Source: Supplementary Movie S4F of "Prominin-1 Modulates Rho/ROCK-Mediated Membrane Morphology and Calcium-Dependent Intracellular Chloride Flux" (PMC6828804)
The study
The authors overexpress or remove Prominin-1 (Prom1), a five-pass membrane protein, in cultured cells and test its part in cell shape and in chloride levels inside the cell.

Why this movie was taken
It belongs to a rescue test. Mouse embryonic fibroblasts from Prom1 knockout embryos were transfected with Prom1-ΔKLAKY, a mutant lacking five amino acids of the carboxyl-terminal cytoplasmic region, tagged with YFP to identify transfected cells. They were loaded with MQAE, a dye quenched by chloride (brighter when chloride falls), and given 5 µM A23187, a calcium ionophore. The supplement lists this file as the MQAE channel and its companion, S4E, as the GFP/YFP channel of the same construct. The frames are shown in green, so which channel is seen is not certain. Single panel, confocal, 16 frames; methods give 1 min intervals, but no clock is printed and the time of ionophore addition is not marked. Scale bar 10 µm.

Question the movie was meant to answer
Does the signal in these cells change over time around ionophore treatment, and if so how, when and where?

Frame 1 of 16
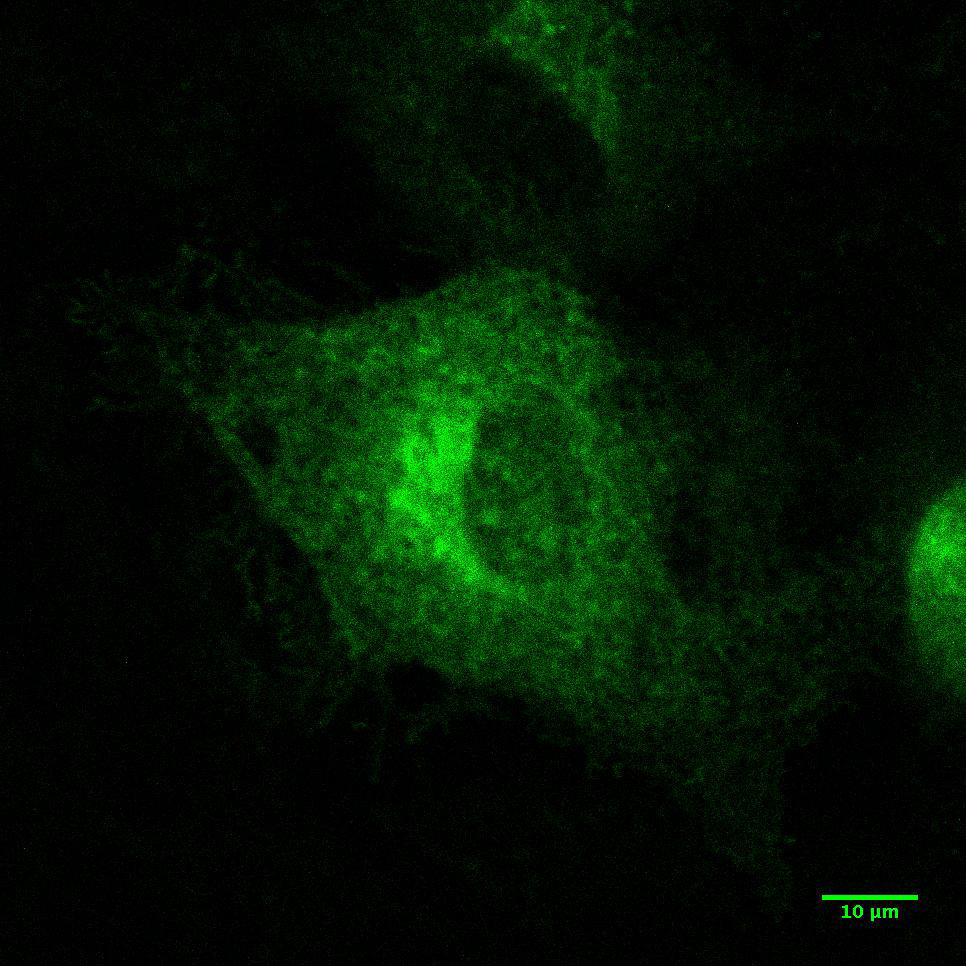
This fibroblast lacks its own Prom1 and carries a mutant copy missing five residues of its cytoplasmic tail. In other work Prom1 is modified in ER membranes on its way to the cell surface and gathers in highly curved protrusions (PMC10967083). A23187 carries calcium into the cytosol, and in many cells that opens calcium-activated chloride channels; the test is whether the truncated protein supports such a chloride loss.

What shines here is almost certainly the YFP on the mutant, not MQAE. In the companion recording of the same field every cell is filled with dye, whereas here only a few cells shine, as expected after transfection. The GFP-control pair shows the same mismatch with its labels, so the two names were probably exchanged. The movie therefore maps the protein, and its brightness is not a chloride reading.

The cell is well spread. Its YFP is strongest in a crescent hugging one side of the nucleus, where the Golgi usually lies, and mesh-like through the cytoplasm, as in ER. Over the nucleus it is a little under half as bright as in the crescent, perhaps from membranes above and below it or some free YFP. Fine, branched processes, probably filopodia or retraction fibres, fringe the margin; one, about 8 µm long, reaches into the gap beside the flat neighbour.

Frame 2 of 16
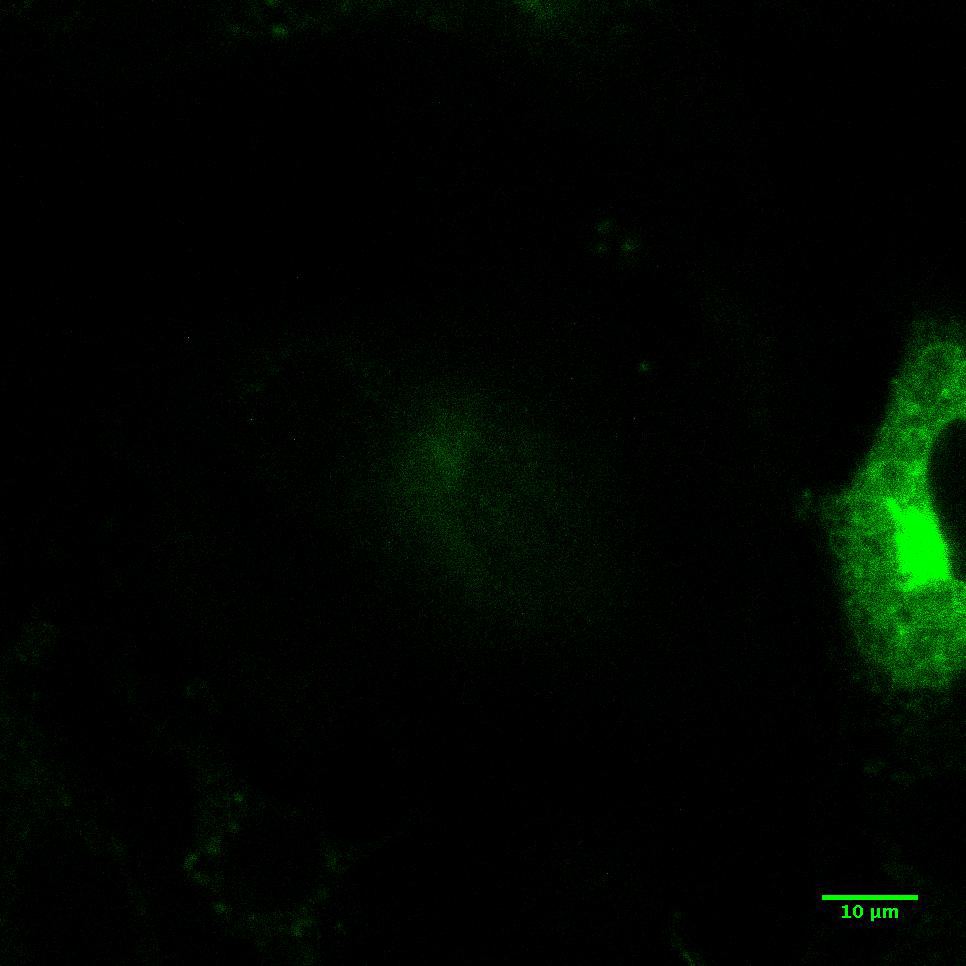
The central fibroblast has probably not lost its protein; the optical section has most likely moved off it for a moment, probably upward. Its perinuclear crescent, the presumed Golgi, stays in the same place but is now a faint blur at about one seventh of its former level, and its cytoplasmic mesh and fine processes have vanished. A loss of YFP fluorescence would dim the cell without blurring it, and detachment or rounding would be expected to shift or gather the crescent. In the companion dye recording the frame of the same number still shows this fibroblast spread.

The compact neighbour instead comes into sharp view, probably because it stands taller than the flat fibroblast. It shows a dark nucleus, a very bright body pressed against it that is probably its own Golgi, and cytoplasm around small dark spaces, perhaps vacuoles. Its brightening only means that a different level is being sampled.

The recordings of the GFP control and of full-length Prom1 are also disturbed at this same frame, by dimming or a jump in focus. A shared handling step is therefore likely, probably the ionophore being added at about this time, although nothing in the movie marks it.

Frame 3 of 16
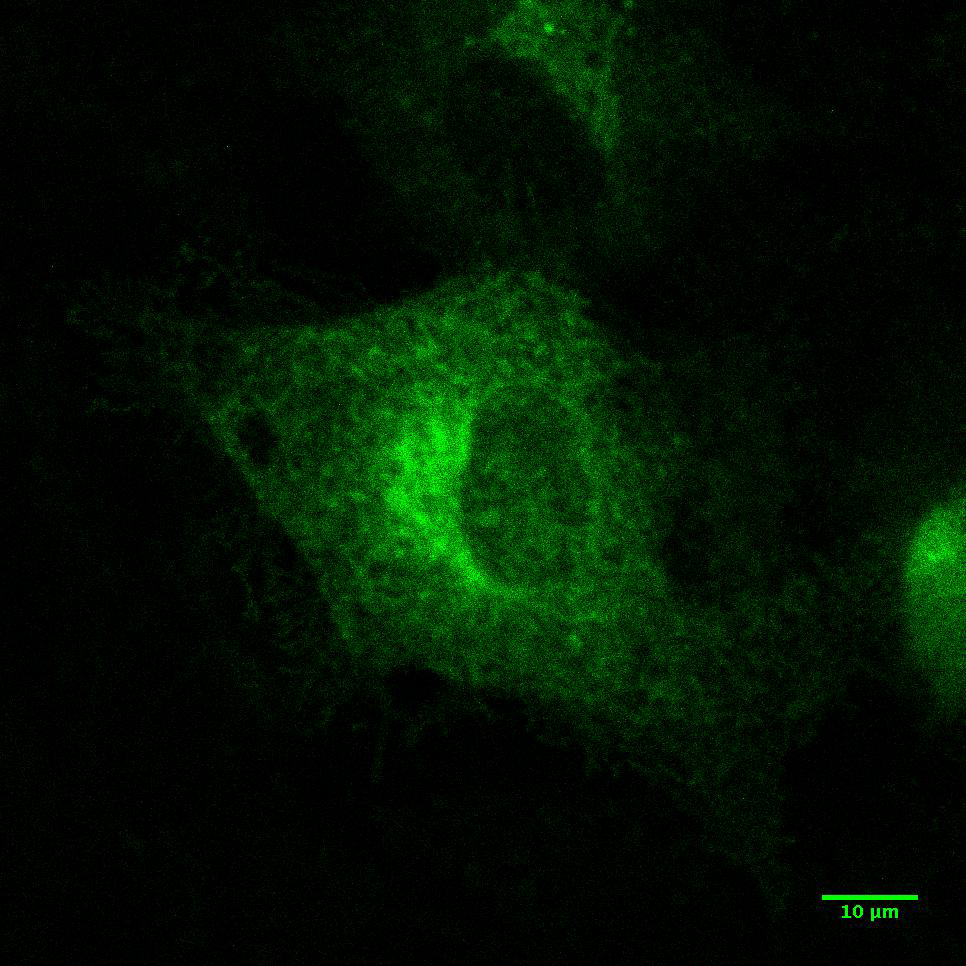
The fibroblast was intact all along, and its secretory-pathway membranes come back into view as the focal plane returns to the flat cell. The presumed Golgi crescent is again sharp against the same side of the nucleus and within about 2% of its first level, with the ER-like mesh, a faint rim around the nucleus that is probably nuclear envelope, and the fine marginal processes. A cell that had rounded up, or a Golgi that had dispersed, would be unlikely to recover this organisation within about a minute.

The compact neighbour does the opposite, losing its sharp nucleus and dark spaces and becoming a smooth, dimmer glow. This exchange supports the focus explanation in the earlier note, and the fibroblast's recovery does not mean that more Prom1-ΔKLAKY-YFP has appeared.

The membrane itself is not idle. The thin process in the gap beside the flat neighbour has moved and now reaches about 10 µm, slightly longer than at the start, so the fibroblast can still extend its surface here.

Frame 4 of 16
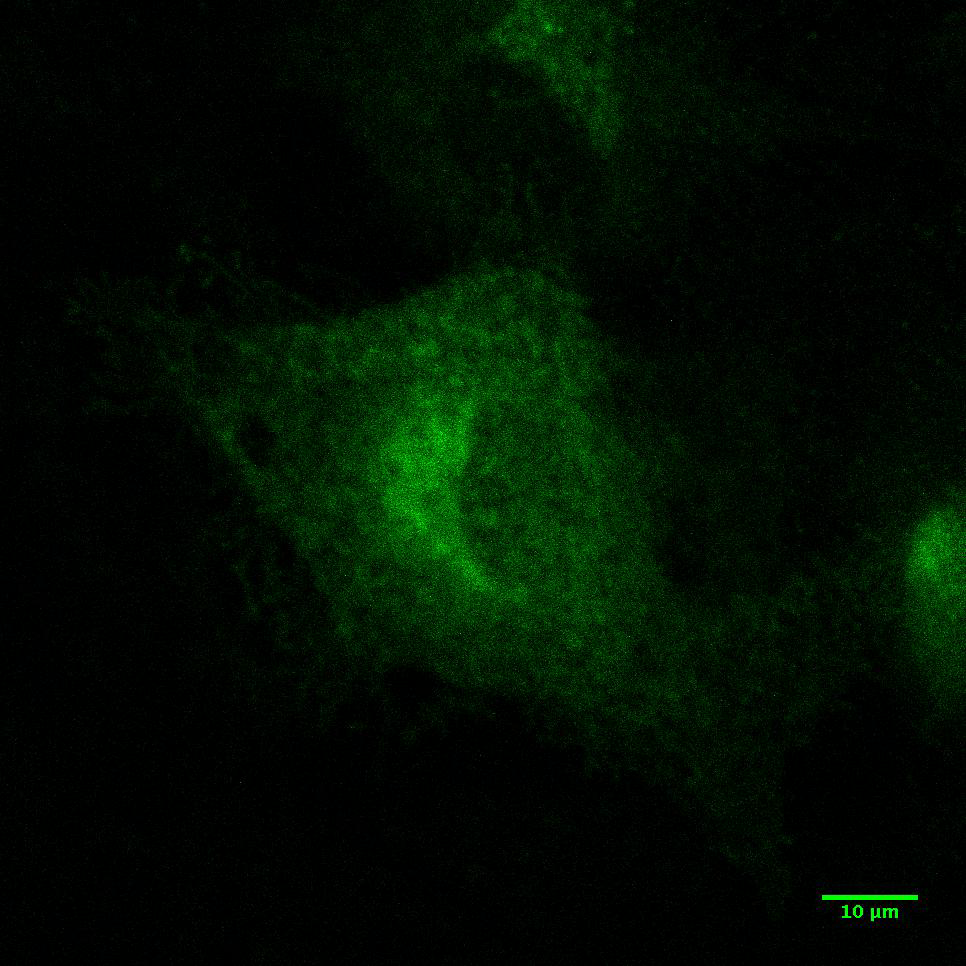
The fibroblast keeps its shape and membrane layout while its YFP signal falls, most likely because the section has slipped toward the substrate rather than because protein is lost. The presumed Golgi crescent stays against the same side of the nucleus but is about 30% dimmer and softer. The ER-like mesh has lost contrast, and the nuclear outline is harder to tell from the surrounding cytoplasm. The nuclear region loses only about half as much as the crescent, and the flat neighbour's nuclear region does not dim at all. Bleaching should lower all of these in similar proportion.

Unlike the earlier exchange, the neighbours do not brighten: the flat one dims, and the compact cell looks dimmer and smaller in section, so the shift is small and shared. The spread margin remains, and the cell has not rounded up, but its fine processes also lose contrast. The one in the gap looks shorter and fainter, at roughly 7 µm; with the focus this soft, a true withdrawal cannot yet be told from a blurred tip. If the ionophore is already present, it has not visibly disturbed the cell body.

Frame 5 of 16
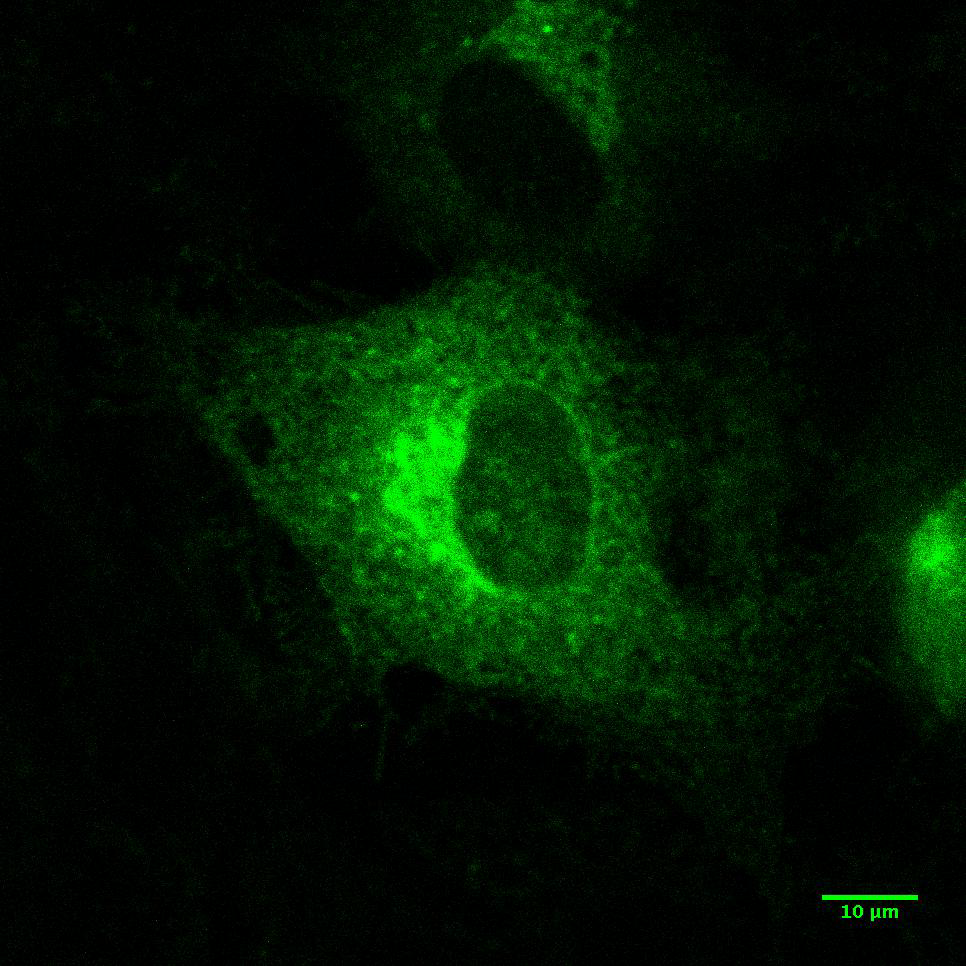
The fibroblast still has a compact, one-sided Golgi and an intact nuclear envelope, and it brightens because the optical section rises to mid-nucleus. The presumed Golgi crescent gains almost 80% and the surrounding cytoplasm about 60%, the nucleus has a sharp oval border with a thin rim, and small puncta, possibly transport vesicles or endosomes, stand out among the ER-like mesh. Over the nucleus the gain is only about 10%. New protein could not arrive this fast in Golgi and ER together, and it would not sharpen the nuclear border.

The level change also reaches the neighbours: the flat one regains a clear nuclear outline and the compact cell presents a larger section, while faint strands under the flat neighbour's nucleus, which probably lie near the substrate, disappear. Most of the fibroblast's own marginal processes come back with better contrast, so the earlier dimming was largely focus.

The process in the gap is different. It is sharp again but only about 6 µm long, compared with 10 µm two minutes ago, so it is probably being withdrawn. Calcium entry or ordinary turnover of a protrusion could do this.

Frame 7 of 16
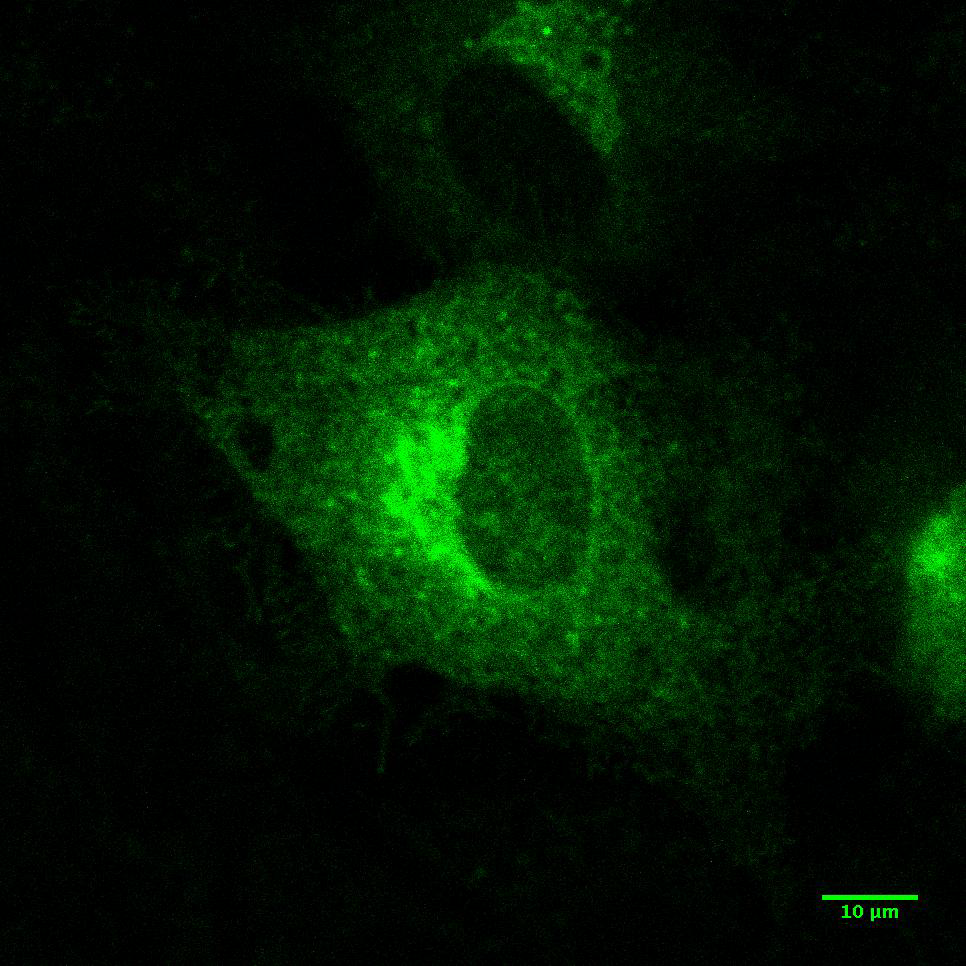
The fibroblast withdraws its thin process from the gap over these two minutes while the rest of the cell holds steady. The process shortens from about 6 µm to a stub under 2 µm, roughly 2 µm per minute. A neighbouring process that runs alongside it stays attached and in view, and focus hardly changes, so this is a local retraction and not a lost plane. It may reflect actin turnover in one protrusion; a rise in calcium could drive it, but nothing here reports calcium.

The presumed Golgi crescent stays compact and within about 3% of its level, and the nucleus, cell body, flat neighbour and compact cell also hold. The nuclear rim keeps its contrast, so the slightly softer ER-like mesh is at most a small focal change. Calcium entry through NMDA receptors can break up ER in neurons (PMC2668765), but nothing comparable is seen.

Membrane traffic probably continues beneath this. About half of the cytoplasmic puncta are found again at the same spot a minute later, more than chance would give, while others appear or vanish, consistent with vesicles moving through the section. Bleaching must be slight over this stretch.

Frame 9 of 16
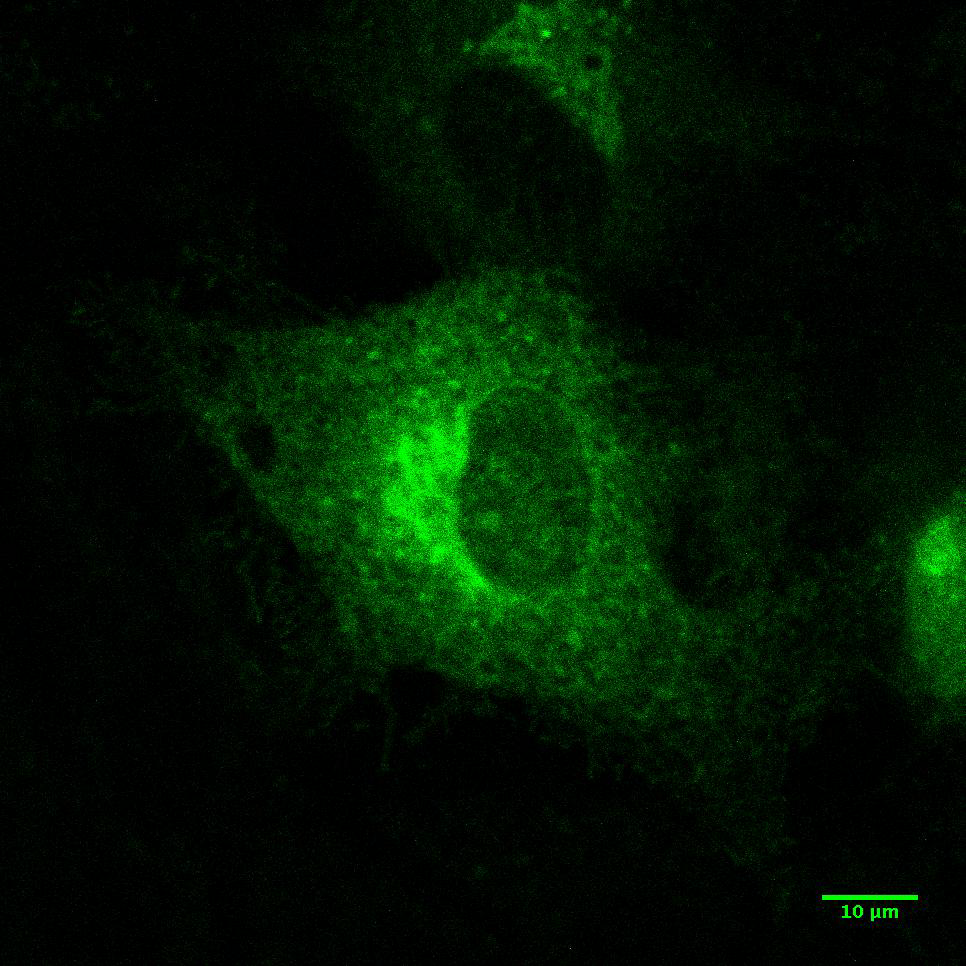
The fibroblast stays in much the same state for another two minutes, with its Golgi and ER intact and its withdrawn process not regrown. The presumed Golgi crescent remains one compact body against the nucleus, about 4% dimmer. The nuclear border blurs gradually in both this cell and the flat neighbour, while fine processes at the thin margin, and the strands beneath the flat neighbour, become a little clearer. That fits a slow drift of the section toward the substrate and not a loss of protein. Because basal processes are now better seen, the empty gap confirms that the process there truly retracted.

Several puncta and a patch over the nucleus persist throughout. The companion dye recording shows a brighter spot at the same place inside the nuclear outline, so the patch probably belongs to the nucleus, either a nucleolus or an infolding of the envelope that carries ER membrane.

The cell body neither blebs nor retracts, so if A23187 is already present, calcium entry has not visibly disrupted its overall shape or Golgi.

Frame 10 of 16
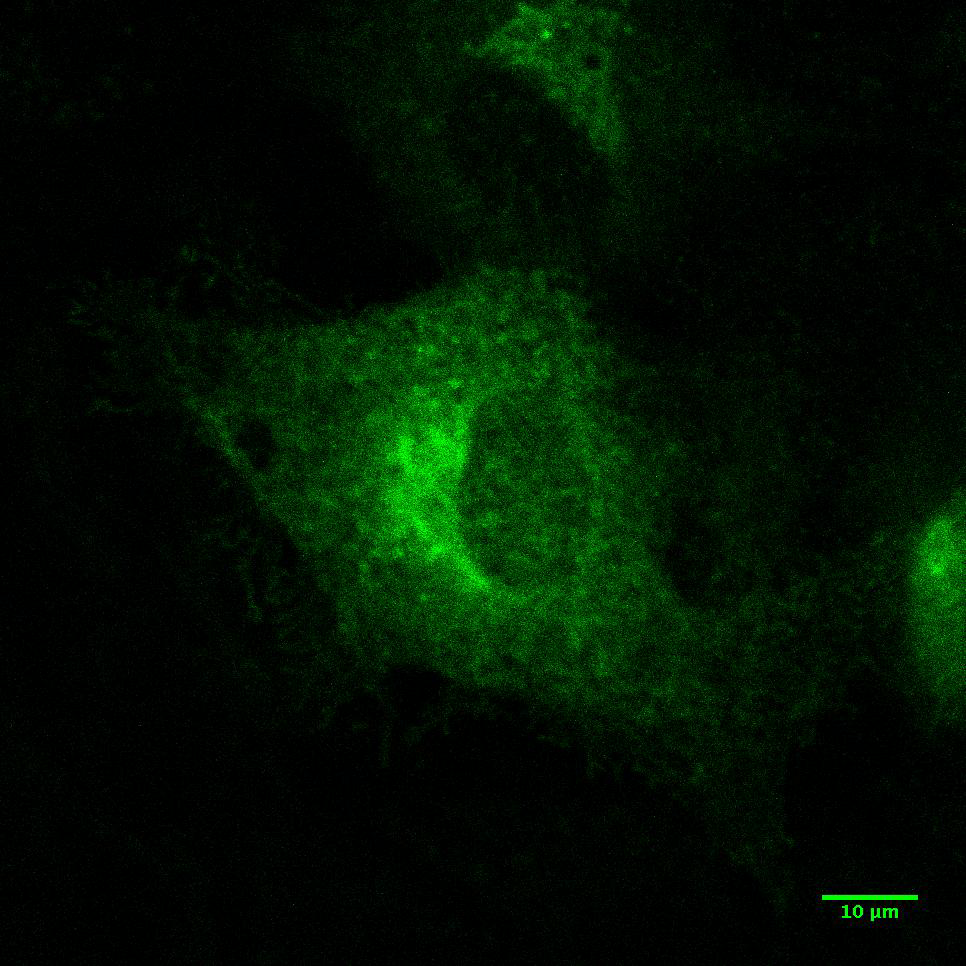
The fibroblast's Golgi and nucleus probably have not changed; the section has most likely slipped further toward its adherent underside, continuing the drift noted earlier in one larger step. The presumed Golgi crescent and the cytoplasm around it dim by about 15% but keep their outline, and the far side of the nuclear rim nearly merges into the cytoplasm. The nuclear region barely dims. The outermost branched processes and the strands beneath the flat neighbour gain contrast, while the thicker parts of the margin, such as the edge beside the small dark space and the tapering extension toward the compact neighbour, lose only about half as much as the crescent.

This gradient from the high parts of the cell to its base is what a descending section would give. Bleaching would dim them all alike, and the preceding minutes at nearly constant focus showed almost none, so it can explain little of this step. The flat neighbour and the compact cell dim too, as a shared focal shift predicts. The cell stays spread, with its remaining processes attached, so no contraction of the cell body is evident.

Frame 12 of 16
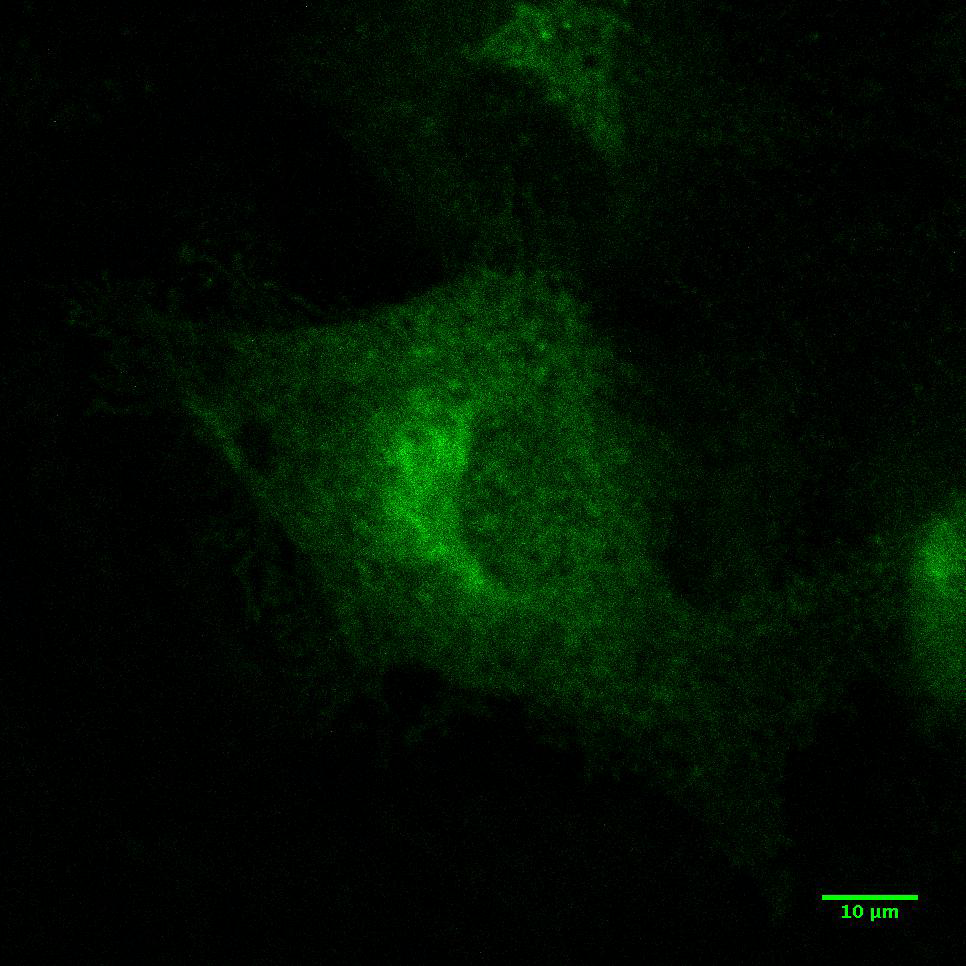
The fibroblast keeps its organisation over these two minutes while its YFP signal fades, most likely because the section is still settling toward the adherent underside. The presumed Golgi crescent dims step by step, by almost a quarter, while holding its place and outline; the ER-like mesh softens, its puncta become hard to find, and the far nuclear border is now almost lost.

The nuclear region loses about 14%, less than the crescent, and the strands beneath the flat neighbour keep their contrast while the cell around them dims. Bleaching alone should lower all of these in similar proportion, and the earlier stretch of constant focus lost only about 2% per minute at most, against more than 10% now. Loss of the tagged protein could not be this fast without some visible change in where it sits.

The edge beside the small dark space now dims as much as the crescent, and both neighbours dim too, so even the margin is passing out of best focus. The cell body has not retracted or blebbed, its outline is unchanged and its Golgi has not scattered, so no calcium-driven collapse is evident.

